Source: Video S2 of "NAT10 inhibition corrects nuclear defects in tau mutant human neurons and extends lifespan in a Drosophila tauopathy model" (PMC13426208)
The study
The authors grow cortical excitatory neurons from human iPSCs, some carrying the frontotemporal dementia mutation MAPT IVS10+16 (MAPT encodes tau), and test what Remodelin, a small-molecule inhibitor of the acetyltransferase NAT10, does in them.

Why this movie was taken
It is part of the live imaging of microtubule growth. The opening label reads "MAPT IVS10+16 B isogenic": neurons from the patient B line with the mutation reverted to wild type by genome editing, used as a control. Left panel: DMSO (vehicle); right panel: Remodelin (7.5 µM in the methods; 24 h). They are separate fields. Greyscale signal is EB3-GFP, a microtubule tip-binding protein driven by the neuron-specific Synapsin1 promoter and delivered by lentivirus; it is used to track growing microtubule ends. Single-plane confocal, 63x objective, 1 frame per second; the figure legend mentions 150 s movies. Neuron age is given as 100 or 120 days in different places. No clock or scale bar is visible in the frames supplied; playback speed is not stated.

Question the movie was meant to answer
How does EB3-GFP move in these control neurons with vehicle, and is it the same or different with Remodelin?

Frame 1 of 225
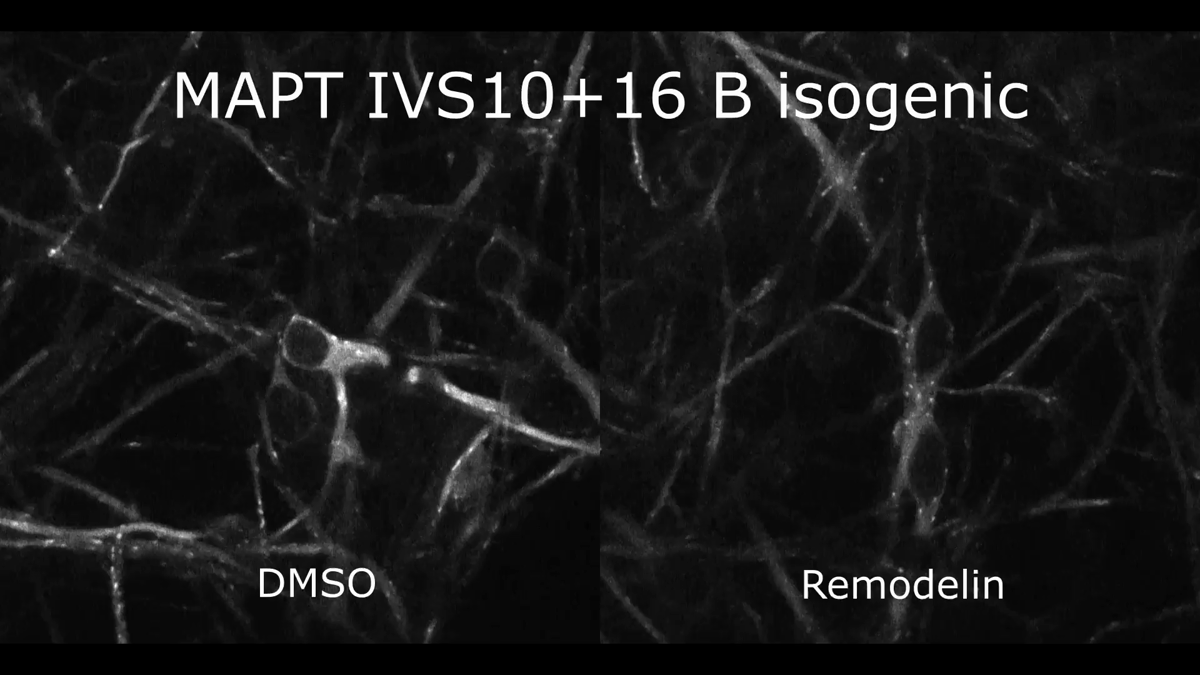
These human cortical neurons keep their long processes supplied and shaped with microtubules, polymers that grow mainly at their plus ends by adding GTP-tubulin. EB3 recognises the freshly added stretch and leaves as the lattice matures, so in other neurons EB3-GFP forms a short comet that travels with each growing end and fades when growth stops. Tau binds the older lattice behind it. The IVS10+16 mutation raises exon 10 inclusion and so 4R tau; here it has been corrected, so the movie asks whether inhibiting NAT10 alters microtubule growth without that mutation. NAT10 acetylates RNA and, reportedly, proteins; in progeria cells, Remodelin reorganises microtubules, so an effect is plausible.

At this moment both cultures hold a dense mesh of neurites around a few cell bodies, whose nuclei stand out as dark ovals because EB3-GFP stays in the cytoplasm. Discrete puncta, probably plus-end comets, dot neurites in both fields, and in the Remodelin field they also crowd the cell body and proximal processes of the central neurons. Remodelin has therefore not abolished punctate EB3, though one frame cannot show that the puncta move. The central DMSO neuron has a brighter, smoother signal, probably more unbound EB3-GFP from uneven lentiviral expression, which could mask comets and should not be read as a drug effect.

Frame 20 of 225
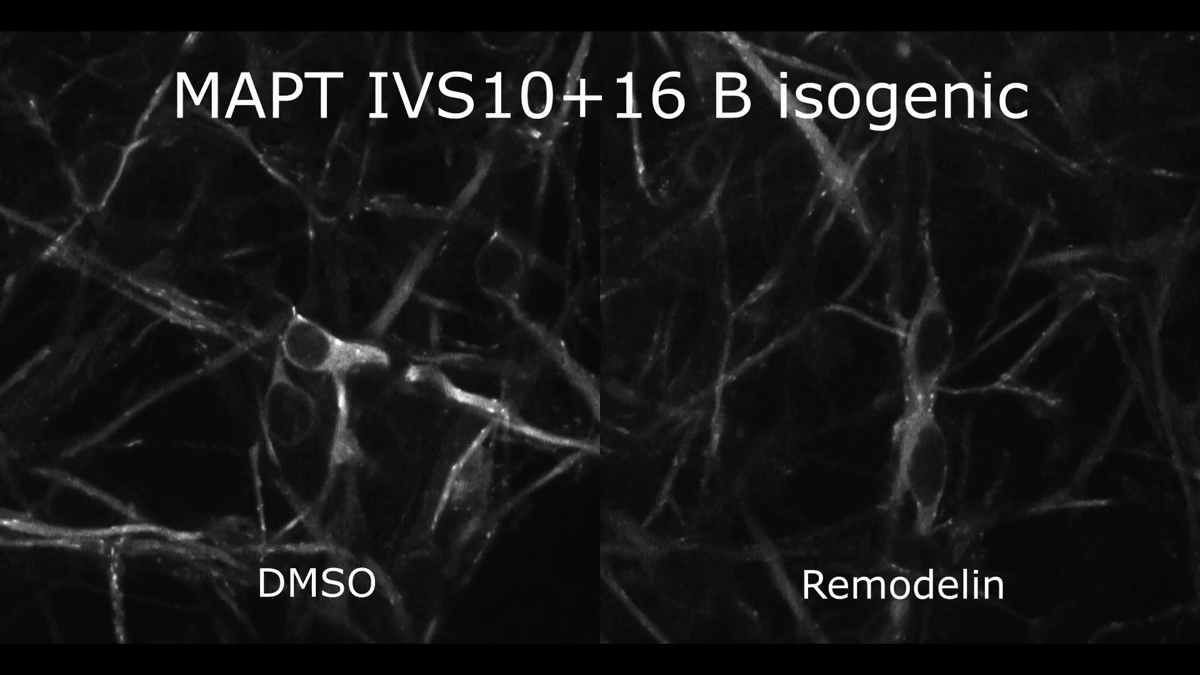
Microtubules are growing outward from the central DMSO neuron while its soma and neurites hold their places. One EB3 comet moves from the corner of the soma into the thin process that starts there, and a second follows along the soma's upper rim, covering about a quarter of a nuclear width in roughly 13 s. Because EB3 marks growing plus ends, this direction means that these microtubules point their plus ends away from the cell body. In the descending process a bright EB3 front also slides away from the soma. A neighbouring rounded soma develops a bright cap where its process begins, and spots gather where the thick process crosses another neurite.

In the Remodelin neurons, comets travel too: one runs outward along the side branch that leaves between the two central somata. Some puncta beside the upper nucleus dim, while those between the somata stay as strong. Plus ends therefore keep growing with NAT10 inhibited.

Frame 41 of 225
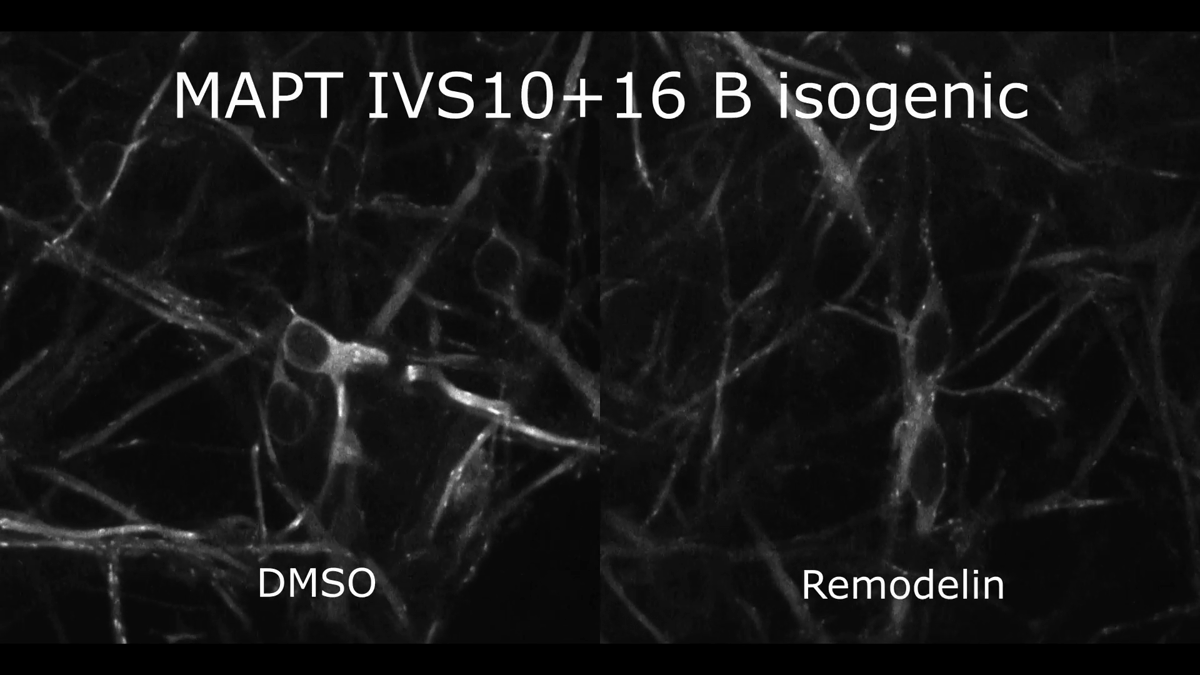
Two microtubules are extending one after the other into the thin process at the corner of the central DMSO soma. The bright EB3 tip there moves outward by about a quarter of a nuclear width, with a fainter comet ahead of it. Movement along the process, at the pace of the other comets, fits growing plus ends and not an EB3-GFP store in the neck. The EB3 front in the descending process also keeps advancing away from the soma, so plus ends are leaving this neuron along more than one process.

Beside the nucleus of the neighbouring rounded soma, one comet climbs steadily toward the capped pole. The cluster where the bright neurite is crossed by another weakens, as expected if ends pass through or stop growing.

In the Remodelin neurons, the comet in the side branch continues outward and other puncta move along the neurites, so directed growth persists with NAT10 inhibited.

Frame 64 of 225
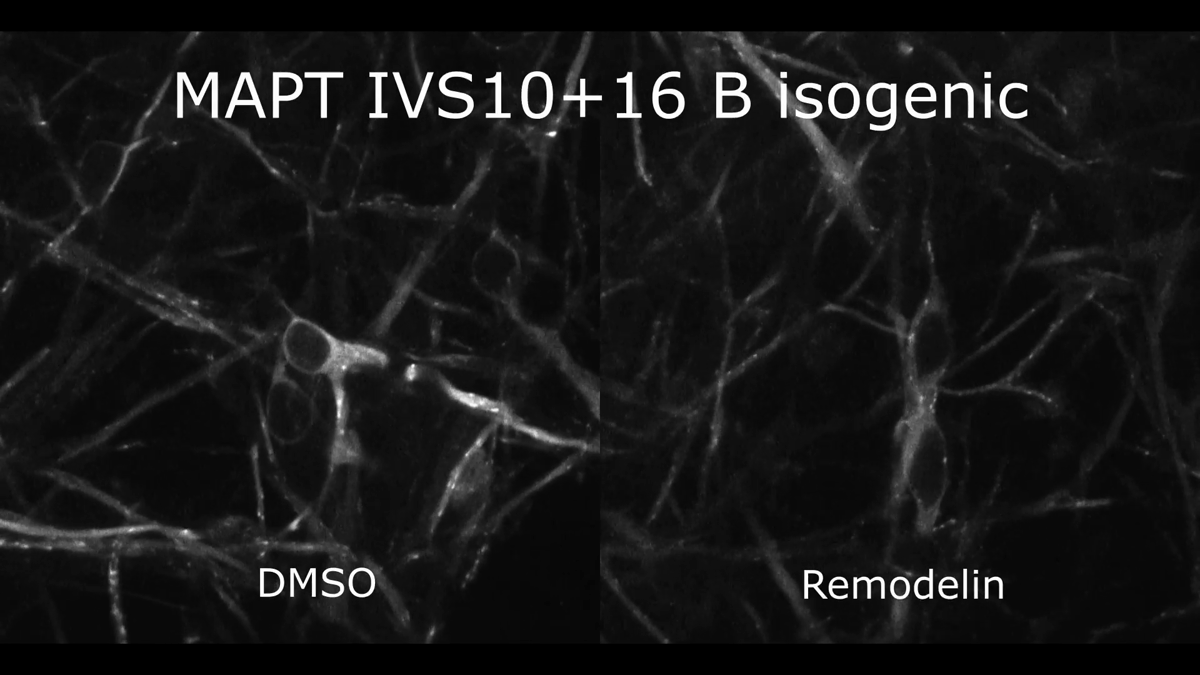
The two microtubules that entered the thin process at the DMSO soma corner have moved out of view or stopped growing. Their comets travel farther along it and fade over the first half of this interval, leaving the process faint. In the descending process the first EB3 front likewise fades about half a nuclear width along its path, and a second starts behind it and advances. Growth along one process is therefore renewed by successive plus ends.

The broad process loses its distinct spots and becomes smoother, while new spots appear where the descending process leaves the soma. Beside the neighbouring rounded nucleus, the comet keeps climbing. Growth is thus local, with different sites active at different times.

In the Remodelin neurons, the side-branch comet is still moving outward after about 40 s. A second follows it, so microtubule growth with NAT10 inhibited can be long-lasting and repeated along one path.

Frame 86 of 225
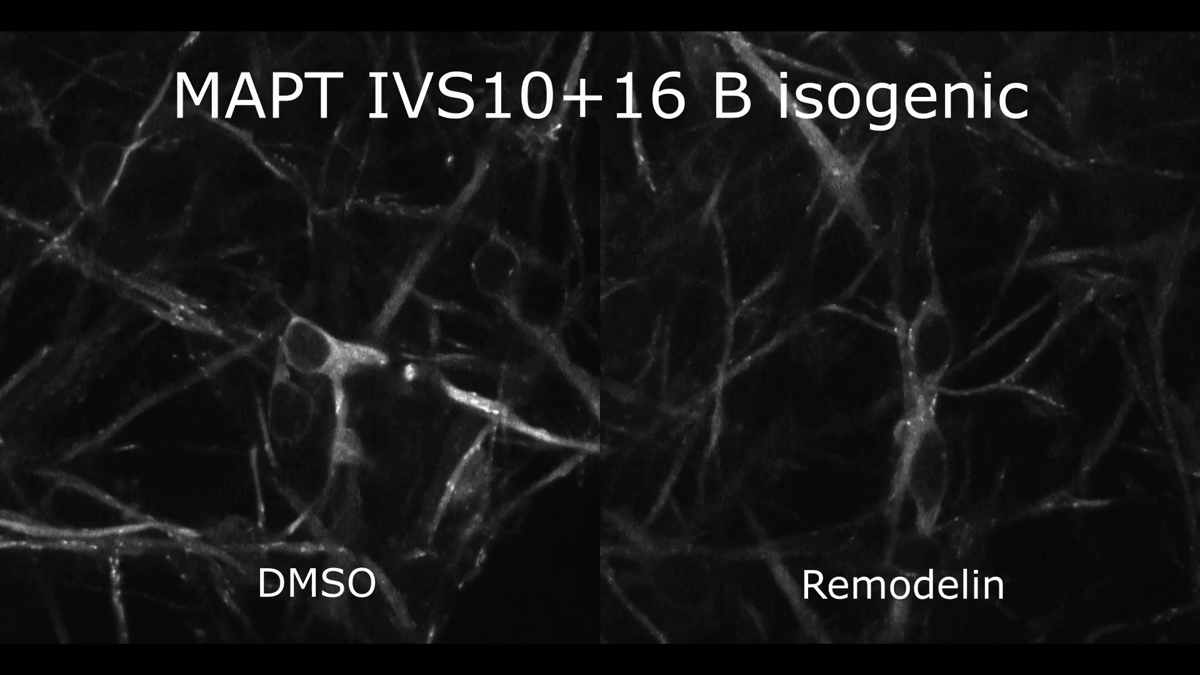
Plus ends keep advancing along neurites that hold their places. In the central DMSO neuron's descending process, the bright EB3 band moves slowly away from the soma, so it is more likely one or a few overlapping growing ends than a fixed store of EB3-GFP. The neighbouring rounded soma loses its bright cap, while the comet beside its nucleus continues and small puncta mark its rim. The thin process at the central soma's corner stays dim, so no new growth has entered it yet.

In the neurite bundle beside the central soma, some strands carry comets toward that soma and others carry them away. The bundle therefore holds microtubules of opposite orientation, probably because neurites of different cells run together, although dendrites of vertebrate neurons also have mixed polarity (PMC12718633). The isolated focus beyond the broad process barely moves and is not a comet.

In the Remodelin neurons, a second comet is moving outward in the side branch, with no sign that growth is being stopped.

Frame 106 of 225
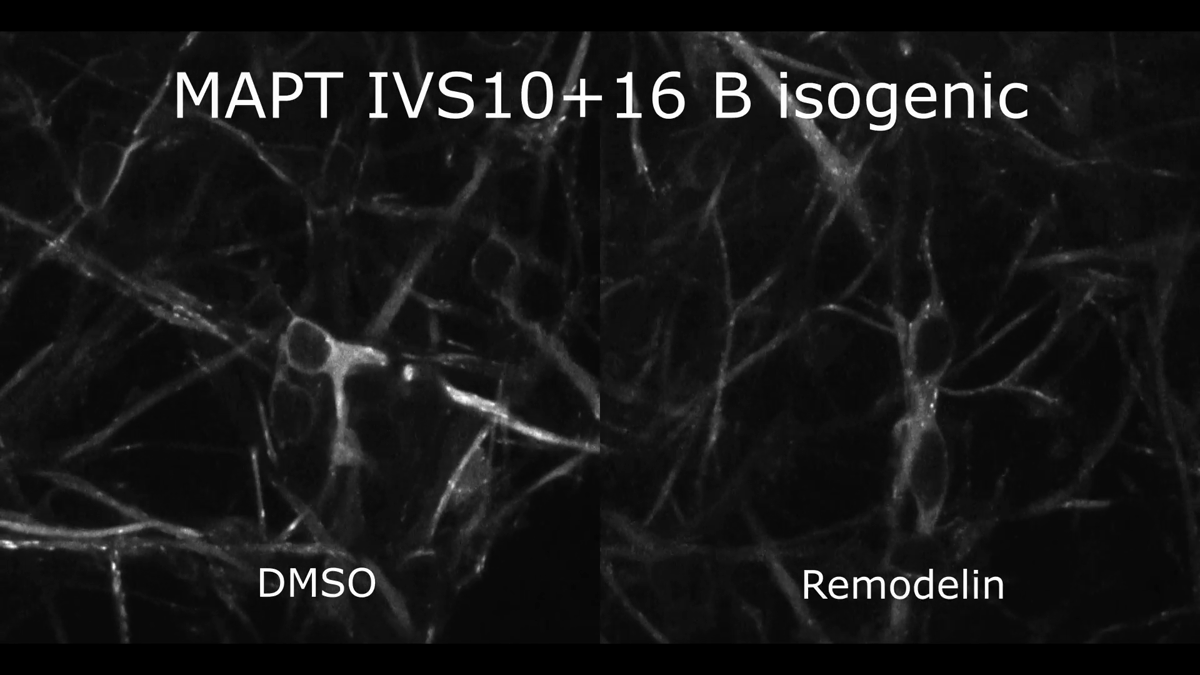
Microtubule growth continues as a relay of separate runs. In the central DMSO neuron, the second EB3 front in the descending process reaches its farthest point midway through the interval and then weakens, as expected when plus ends stop growing and lose EB3. A new comet then appears in the thin process at the soma corner, so plus ends are using that path again. In the short, thin neurite below, EB3 leaves the upper end and moves down it, again as a travelling plus end.

The bundle beside the central soma still carries comets in both directions along separate strands. Puncta there keep their spacing fluid because the ends move independently, not because the neurites shift.

In the Remodelin neurons, the second side-branch comet goes on outward. Puncta also travel up the edge between the two central somata toward the base of that branch, so growth there is directed and repeated.

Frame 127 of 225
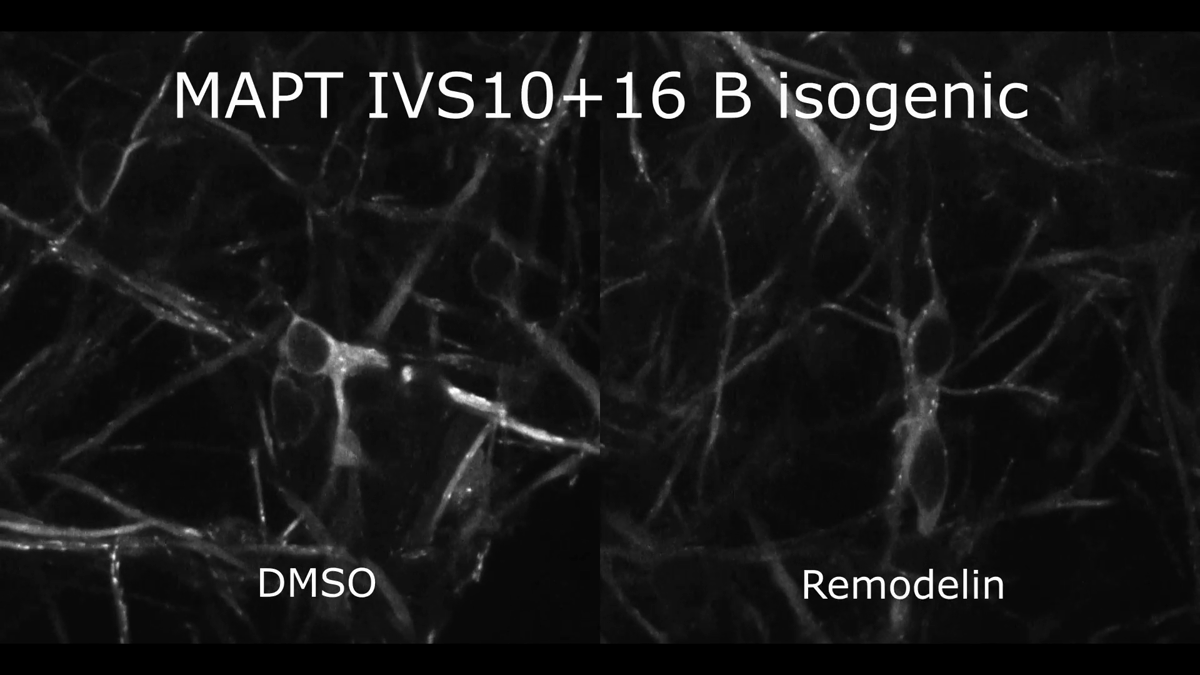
Plus ends in the central DMSO neuron now grow in opposing directions. One comet moves outward along the thin process at the soma corner. A punctum near the tip of the broad process edges toward that tip and then disappears, as expected if growth stops. At the same time comets form in the base of the broad process and begin to travel back toward the nucleus, so this process probably contains some microtubules pointing inward. Mixed orientation is usual in vertebrate dendrites (PMC12718633), although this process has not been identified as one. The isolated focus beyond it creeps only slightly toward the soma, far slower than a comet.

This interval is about 14 s. In the Remodelin neurons, the side-branch comet keeps the same outward course and has now been visible for more than 40 s. Puncta are dimmer in the lower central soma but remain bright at its junction with the upper one, so that local loss is not a general stop.

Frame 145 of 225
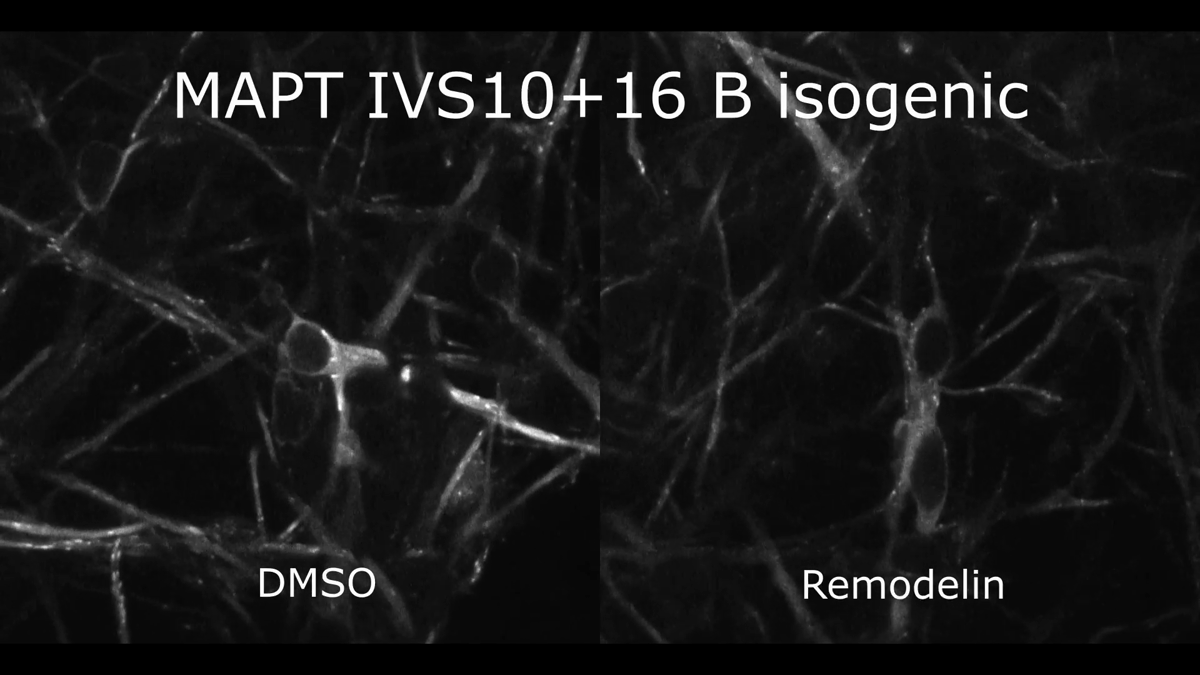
Several microtubules are growing through the junction of the central DMSO neuron's main processes. Two short, bright EB3 comets lie side by side in the junction and move toward the nucleus. The lower one is heading for the nucleus's lower edge, while another comet advances along the upper rim. A fresh EB3 front also moves away from the soma down the descending process, following the path of the earlier ones. The bright junction is thus a crossing point for plus ends going in different directions, and not a cluster fixed in place.

These comets turn along the nuclear edge where the cytoplasm narrows, probably guided by the space between nucleus and membrane.

In the Remodelin neurons, one comet continues outward in the side branch and another climbs the edge between the central somata. The processes of both conditions therefore carry directed growth at this time.

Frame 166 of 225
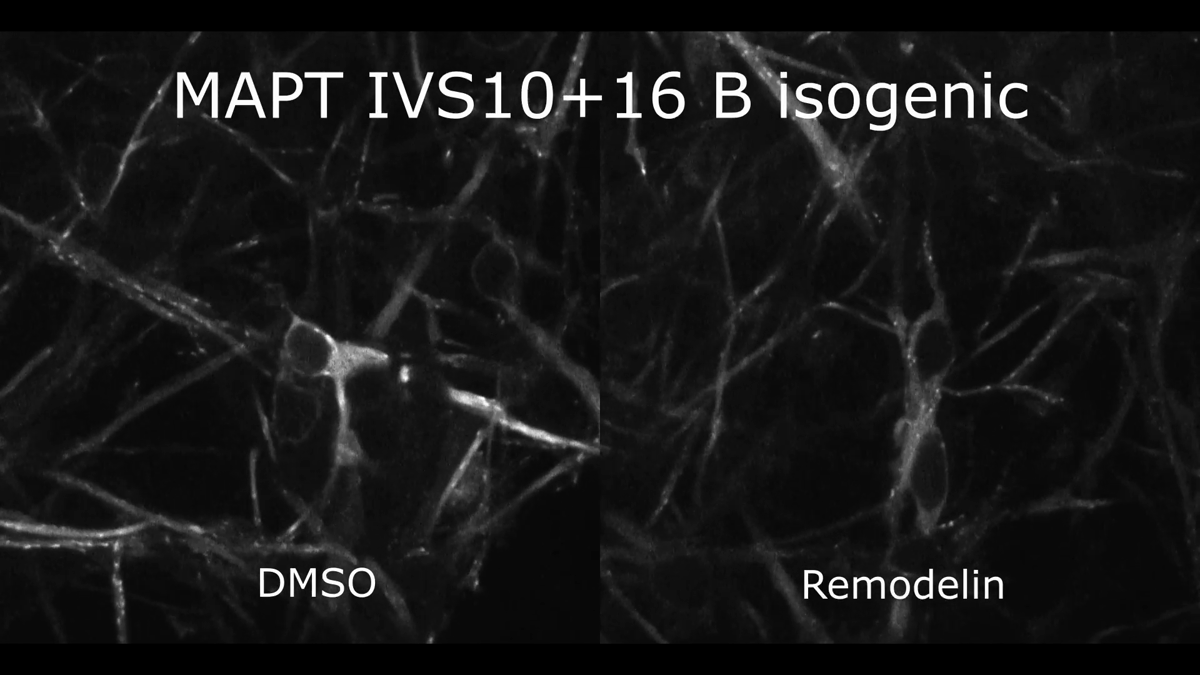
The central DMSO neuron's bright junction disperses because its growing ends have moved on. The lower comet now travels along the lower edge of the nucleus, and the leading upper comet passes over the nucleus with a second one behind it. Both routes bend around the nucleus, and no comet is seen to cross it. The EB3 front in the descending process fades near the place where earlier ones faded, leaving a smooth signal that is probably unbound EB3-GFP. EB3 also marks the tip of the broad process by the end.

The bundle beside this soma carries rows of puncta along separate strands, with traffic still running both ways.

In the Remodelin neurons, a comet climbing between the two central somata reaches the base of the side branch, and the long-lived comet in that branch nears the end of its run. It has moved continuously for over a minute, so long growth episodes are possible with NAT10 inhibited.

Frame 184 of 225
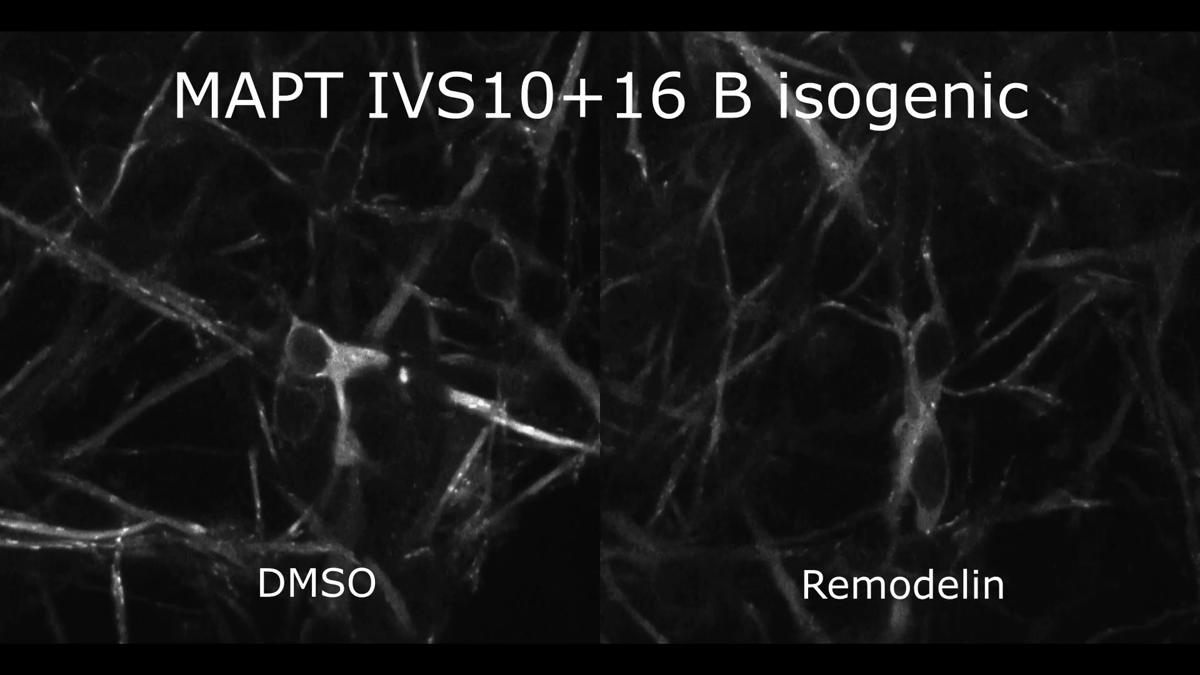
One microtubule in the central DMSO neuron is growing beneath the nucleus. The EB3 focus on the soma's lower rim moves farther along that rim, by about one fifth of a nuclear width in 12 s, and trails a thin line back toward the junction. It is therefore a travelling plus end and not a paused one. Above the nucleus, the second comet of the pair follows the path of the first. The descending process stays smooth, and the bright tip of the broad process fades early.

In the DMSO cell below the neurite crossing, puncta over the soma brighten slightly and comets continue down the neurite beside it, so growth there has not stopped.

In the Remodelin neurons, puncta are stronger in the lower central soma, and a new comet sets out along the side branch. The dimness there has thus reversed, which fits local, intermittent growth or a change of focus.

